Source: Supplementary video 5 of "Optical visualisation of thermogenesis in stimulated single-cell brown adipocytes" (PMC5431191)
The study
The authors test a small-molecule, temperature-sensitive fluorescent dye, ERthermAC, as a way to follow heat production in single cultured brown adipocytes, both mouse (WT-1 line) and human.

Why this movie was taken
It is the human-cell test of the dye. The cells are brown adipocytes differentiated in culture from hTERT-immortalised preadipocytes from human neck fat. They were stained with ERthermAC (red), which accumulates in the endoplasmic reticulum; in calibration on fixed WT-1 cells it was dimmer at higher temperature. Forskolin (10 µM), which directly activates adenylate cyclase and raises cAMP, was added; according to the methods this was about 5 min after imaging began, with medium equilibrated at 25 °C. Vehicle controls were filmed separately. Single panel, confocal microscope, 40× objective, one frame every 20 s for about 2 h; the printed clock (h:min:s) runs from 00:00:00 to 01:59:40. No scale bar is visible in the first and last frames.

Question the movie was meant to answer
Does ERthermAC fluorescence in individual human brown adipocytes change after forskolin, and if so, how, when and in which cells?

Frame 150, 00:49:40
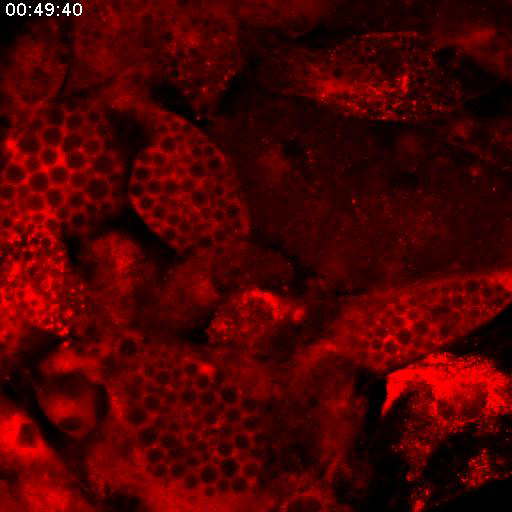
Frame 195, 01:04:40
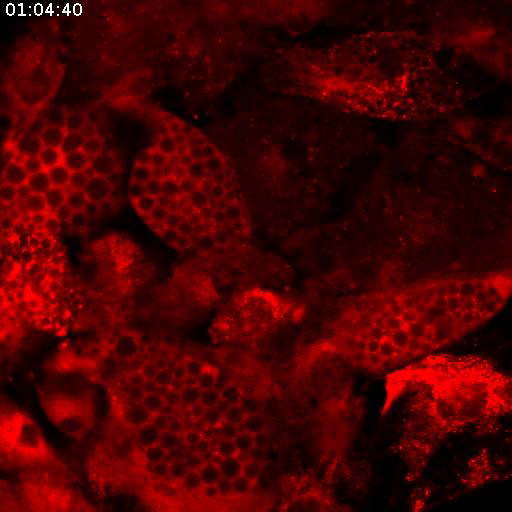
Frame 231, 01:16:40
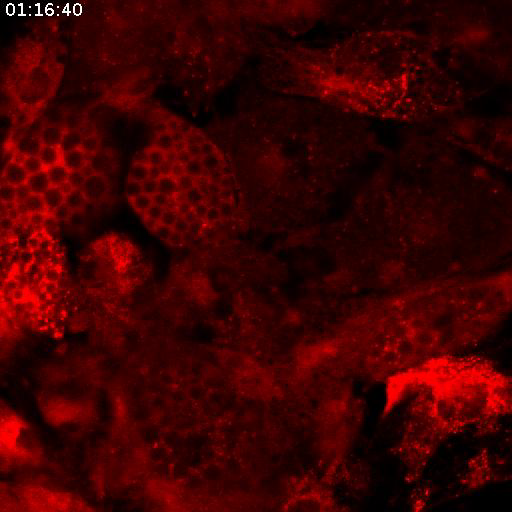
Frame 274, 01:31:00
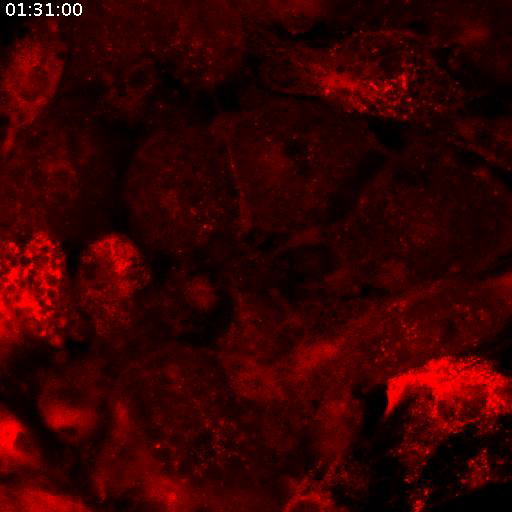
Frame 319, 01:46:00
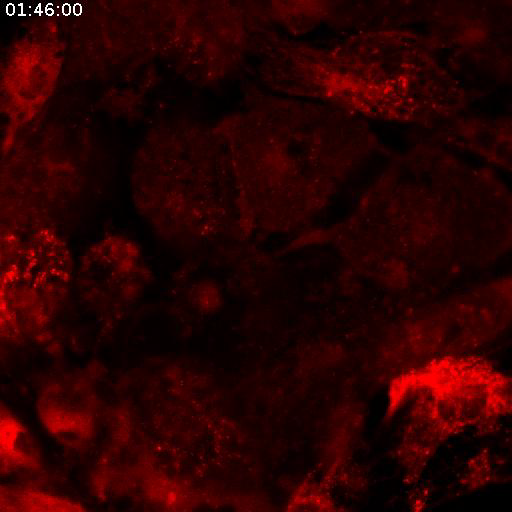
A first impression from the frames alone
Each adipocyte waits a different, long time, then loses ERthermAC signal within minutes and does not return to baseline. Frames: cells hold steady or brighten slightly for 37 to almost 100 min after the scheduled addition, then most drop within a few minutes, while touching neighbours stay intact. Established: forskolin raises cAMP within minutes in brown adipocytes, and heat cannot stay confined to one cell beside an equally conductive neighbour for many minutes. Inference: a slow variable (fatty acid load, ATP, calcium, ER or mitochondrial integrity) reaches a cell-specific threshold and triggers an irreversible switch. The lag and irreversibility fit a permeability or ER-integrity event better than graded heating, although delayed thermogenesis could be the trigger.

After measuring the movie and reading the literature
Brown fat cells switch one by one, late
After forskolin, each of 11 human brown fat cells measured in this one field kept its dye signal for roughly 40 to almost 100 minutes, then lost a quarter to over half of it within minutes and did not recover; the paper already reports this, and its reading as heat alone is not secured because the dye pattern inside the cells also changes.

What cannot be said comes first: no integrity dye, calcium, potential or ER-protein signal was recorded in this field, so cause and trigger are untested, and no vehicle movie exists.

What is seen: 11 of 11 named cells fall late, with half-fall times of 46-102 min, falls of 4.3-8.7 min and floors of 0.41-0.77 of the plateau; none ends above its floor. A frame jump fits addition at about 4:20. Three non-responding regions stay at 0.89-1.01, so bleaching or global focus does not make the steps. One region declines mainly gradually. Four pairs of cells fall almost together, so 'each at a different time' is too strong; spacing and neighbour synchrony do not differ clearly from chance. In the one touching pair measured, one cell falls about 35 min before the other.

Staggered loss repeats in the mouse ERthermAC movie and in both JC-1 movies. Plotted vehicle traces stay without drops, and undifferentiated human cells do not respond to forskolin.

What does the fall mean? Uniform dimming should lower droplet and cytoplasmic areas in proportion. In seven droplet-rich cells, droplet areas kept more signal than cytoplasm beyond all nine pre-fall control windows in 7 of 7, but with intervals excluding zero in only 5 of 7; the pattern was clearly lost in 4. Droplet areas still dimmed when followed locally. Focus or shape change could contribute. In single mouse cells, DIC contrast changes as the dye falls, and an ER protein turns granular. I infer a delayed change of cell state with depolarisation and ER remodelling, at 0.65; heat may accompany it. Death is possible but untested. Early JC-1 red loss in some tiles (a quarter by 18 min) speaks against a tight match of the two dyes.

The source paper reports and plots the finding from this very field, reads it as heat, admits unknown factors and leaves the staggering open. The nearest mechanism paper, PMC5518710, already ties the same dye fall in mouse cells to a calcium and pH wave, depolarisation, mitochondrial swelling and ER fragmentation. The reader's abrupt lasting switch is real and known; its irreversibility is shown only to two hours, and the slow threshold variable is a guess. What remains is a modest caution, from seven cells of one movie, against reading the dye as a pure thermometer.

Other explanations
A. Local heating of the ER alone (authors), about 0.15. For: dye calibrated in fixed WT-1, raised respiration, calorimetry, immediate FCCP effect; undifferentiated human cells do not respond (a check's companion S13). Against: non-uniform loss, intervals excluding zero in 5 of 7 cells; 1 of 1 touching neighbour unaffected for about 35 min; implied 25 to 42 C in WT-1 and admitted unknown factors. That heat cannot stay confined to one cell is established physics; the authors invoke a gradient local to the ER.
B. Heating plus remodelling: not excluded; lies inside the best explanation.
C. Membrane permeabilisation or death: about 0.2, a subset of the best explanation, untested. For: no recovery, DIC contrast change, serum-free medium. Against: shape change called slight, ER protein stays in the cell (1 cell), human OCR did not decline.
D. ER pH or calcium acting on the dye: small. ER pH rises to 8.1 but costs only 8.5%; Ca2+ nearly flat in cuvette.
E. Bleaching, drift, global defocus or display: below 0.02 for the steps. Focus change inside a remodelling cell remains open for the contrast test.
F. Fatty acid or ATP load setting the lag: possible, no measurement here.
G. Cell-to-cell spread of the trigger: not supported, but n = 11 is weak.

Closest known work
PMC5431191 (source, opened): same observation, same field, more cells; read as heat.
PMC5518710 (opened by passages), nearest mechanism paper: ISO-treated mouse WT-1 with the same dye; sudden ERthermAC fall (n = 11) in the phase of depolarisation, mitochondrial fission and swelling, and ER fragmentation; waves disappear with electron transport inhibitors; phase-2 Ca2+ comes from outside the cell. It already covers much of the proposed TMRM, calcium, ER-marker and inhibitor work in mouse cells, and still reads the drop as thermogenesis. Differs: mouse, ISO, no human cells.
Left as new: only the unequal droplet/cytoplasm loss in 7 human cells of one movie.
Abstracts only, not opened: PMC5680398 (heterogeneous depolarisation after norepinephrine), PMC5719795, PMC3983686 (fission, fatty-acid-dependent depolarisation), PMC5635136.

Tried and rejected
Within-cell wave: plane R2 0.01-0.36, 0.3-2.7 min per 100 px; no convincing wave at 20 s sampling, though the published seconds-scale wave would be missed. Neighbour synchrony: not significant. Simple 5 min tracked-droplet comparison: the elongated cell failed its own control (1.12 vs 0.95), so replaced by nine control windows per cell. My earlier 'contrast erased' claim is withdrawn. Local contrast relative to brightness falls at first in P1 and P2 but P1 later returns to its starting value. A check fall times for flat regions are forced fits and ignored. Bleaching, global focus and repeated frames rejected.

